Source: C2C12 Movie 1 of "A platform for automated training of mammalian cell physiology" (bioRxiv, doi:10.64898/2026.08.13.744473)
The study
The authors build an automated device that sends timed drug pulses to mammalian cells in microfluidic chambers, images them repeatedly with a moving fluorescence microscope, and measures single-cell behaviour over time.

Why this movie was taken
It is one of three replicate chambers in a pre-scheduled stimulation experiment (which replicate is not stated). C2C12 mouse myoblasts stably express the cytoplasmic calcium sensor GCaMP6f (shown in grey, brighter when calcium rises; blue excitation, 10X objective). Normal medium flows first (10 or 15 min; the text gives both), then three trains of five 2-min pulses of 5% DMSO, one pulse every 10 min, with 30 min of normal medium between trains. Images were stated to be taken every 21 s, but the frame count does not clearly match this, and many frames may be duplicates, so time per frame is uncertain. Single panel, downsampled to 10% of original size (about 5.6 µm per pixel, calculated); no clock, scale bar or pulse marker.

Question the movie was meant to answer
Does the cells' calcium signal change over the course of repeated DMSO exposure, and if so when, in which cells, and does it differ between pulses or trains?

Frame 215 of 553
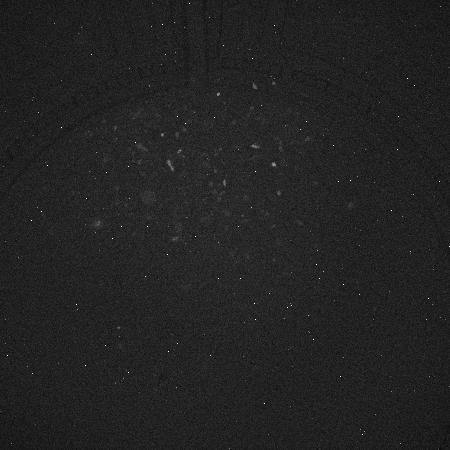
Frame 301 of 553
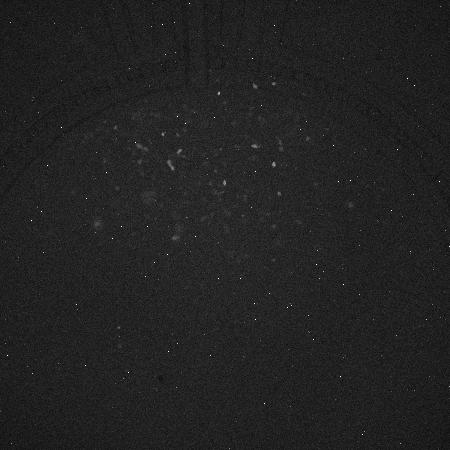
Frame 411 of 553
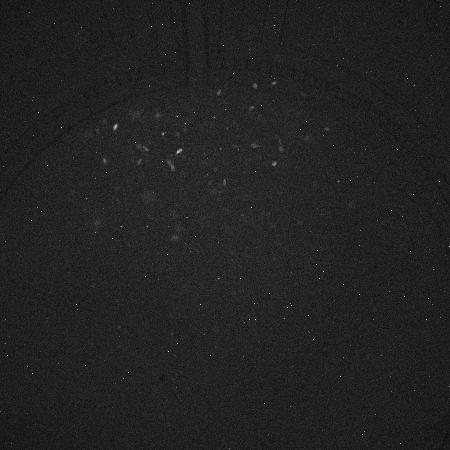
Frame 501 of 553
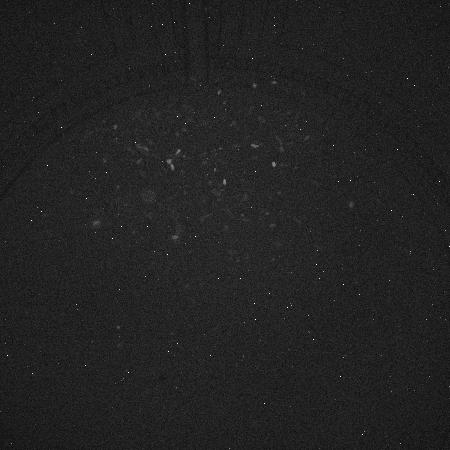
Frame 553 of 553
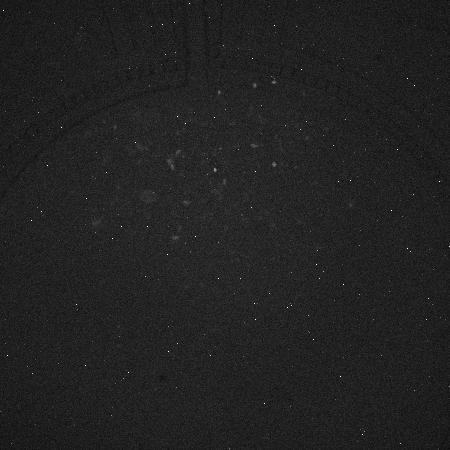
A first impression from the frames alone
Each pulse evokes a staggered sharp flash, then a lower plateau that ends with the pulse. Shared rises in trains two and three begin in cells near the upper wall and reach deeper cells about 20-40 s later, then leave a moderate plateau for about 100 s. In 411 the wall cell and the one above the elongated cell are bright while the cell beside the middle pair is dim. In 215, 301 and 501 many cells are moderately bright together. The order fits a stimulus sweeping in. The two phases could be a triggered store release, followed by sustained calcium, cell shrinkage that concentrates the sensor, or a direct DMSO effect on GCaMP6f. These would have different consequences for reading the device's output as physiology.

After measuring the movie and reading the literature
DMSO pulse: widespread steady glow, occasional flash
In three replicate chambers each two-minute DMSO pulse makes about nine in ten of the measurable myoblasts glow roughly 30-50% brighter while it lasts, with a clear starting flash repeated in only about a fifth, and the glow tends to start and end later in cells farther from the chamber wall.

The tests that would settle mechanism (dye in the same chamber, calcium-free medium, store depletion, a calcium-insensitive reporter, sensor in DMSO) cannot be run on these movies. What follows is timing and shape that are seen, with causes inferred.

Each pulse of 5% DMSO in trains 2 and 3 gives a two-part response: brightness jumps for one or two frames, drops to a shelf, and falls about two minutes after it began. It repeats in both replicate C2C12 chambers. Frames are not duplicated, drift is below a pixel, and a non-responding sphere and the background stay flat.

The two parts behave differently. Among cells chosen only by resting brightness, 286 of 316 cell-trains show the shelf, against 10 of 173 pseudo-pulses at rest. A clear flash above the shelf recurs in at least three of five pulses in 70 of 316, against 0 of 173. The flash count depends on the threshold, and slow sampling misses some flashes. The shelf is also more repeatable.

Cells deeper in the chamber tend to start 25-57 s later than those at the wall, and to end later, with no significant change in duration. Brightness-selected cells agree in most tests, and a PC-3 chamber shows the same order. Contrary results: the trend is weak in train 1, absent by image row in parts of one replicate, nearly flat close to the wall in two, and the end lags less than the start in three of six cases. Uneven delivery is still the best account, because the authors' tracer ran along the walls before filling the centre and a wave between cells would not delay the end.

What the shelf is remains open. Shrinkage is unlikely but not excluded. A DMSO or pH effect on the sensor is possible: DMSO brightens another dye, weakly. In astrocytes DMSO gives a fast store-dependent and a slower sustained calcium response, alone or together, so both parts may be calcium.

The source already plots and names the biphasic mean. In what I read it does not map timing by depth or separate the shelf in single cells.

One consequence: pulse spacing implies about 33 s per frame in train 1 and 21 s later. Resampling removes 55-76% of the train 2 increase in peak height and 42-45% of the train 3 increase. A rise remains, so the reported sensitization looks inflated, not refuted. Overall this is a new case of a known kind, of use mainly for reading this platform's output.

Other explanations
Sensor effect of DMSO, direct or through pH or crowding, about 33% for the plateau. For: widespread (286/316), repeatable, scales with resting brightness (rho 0.60-0.82, inflated by selection), ends with exposure. DMSO itself brightens Fluo-4, under 1.5-fold even at 40%. Against: PC-3 with the same sensor rises by a median of only 0.24, though cell line, depth and resting calcium differ. Untested.
Shrinkage concentrating the sensor, about 12%. Against: wide aperture (5 px) still +47 to +65%, narrow +56 to +80%; widefield light summed over a cell should not rise on shrinking (inference). For: the wide value is lower in all six chamber-trains, which a small shrinkage, or dilution by neighbours, would give.
Cell-to-cell calcium wave as cause of the order, about 5%: does not predict delayed ends.
Cell heterogeneity by position, about 10%: cannot be excluded, as cell density also varies with depth.
Lamp, focus or refractive artefact, under 3%: sphere and background flat; the sphere is one object of unknown nature.
Population averaging alone, under 5%: single cells show both phases.

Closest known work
Nearest opened: PMC10706453 (passages). 0.5% DMSO on Fura-2 rat astrocytes gives a fast short T1R and a slower sustained T2R, alone or together in single cells; T1R is lost with thapsigargin in calcium-free medium, T2R does not need external calcium. Same: two separable components that vary by cell. Differs: astrocytes, ten-fold lower dose, ratiometric dye, no timed washout or repeats. Left as new: counts in C2C12 with GCaMP6f at 5%, the plateau ending with each pulse over repeated pulses, and lag by position.
Source preprint (opened): biphasic mean and wall-first tracer already there.
PMC3404987 (opened): little calcium entry below 10% DMSO at short times, which counts against simple membrane leak here; DMSO raises Fluo-4 fluorescence itself.
PMC4804238 (passages): single-cell calcium rise under hypertonic stress in a microfluidic device with a Calcein control.
Morley and Whitfield 1993 and Yamamoto 1989: references only, not opened. PMC5587528: abstract only.

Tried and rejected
Image row as depth: inconsistent, partly null; replaced by radial distance from the wall, a choice made after seeing the first result, then rechecked on brightness-selected cells. 'Every cell has a plateau' and 'area equal across trains': dropped, those cells had been chosen by response; brightness-only selection gives 286/316 and a higher final area. 'Half or more of the sensitization is sampling': narrowed, it holds for train 2 but is 42-45% for train 3. Lamp, drift and duplicate frames: excluded.

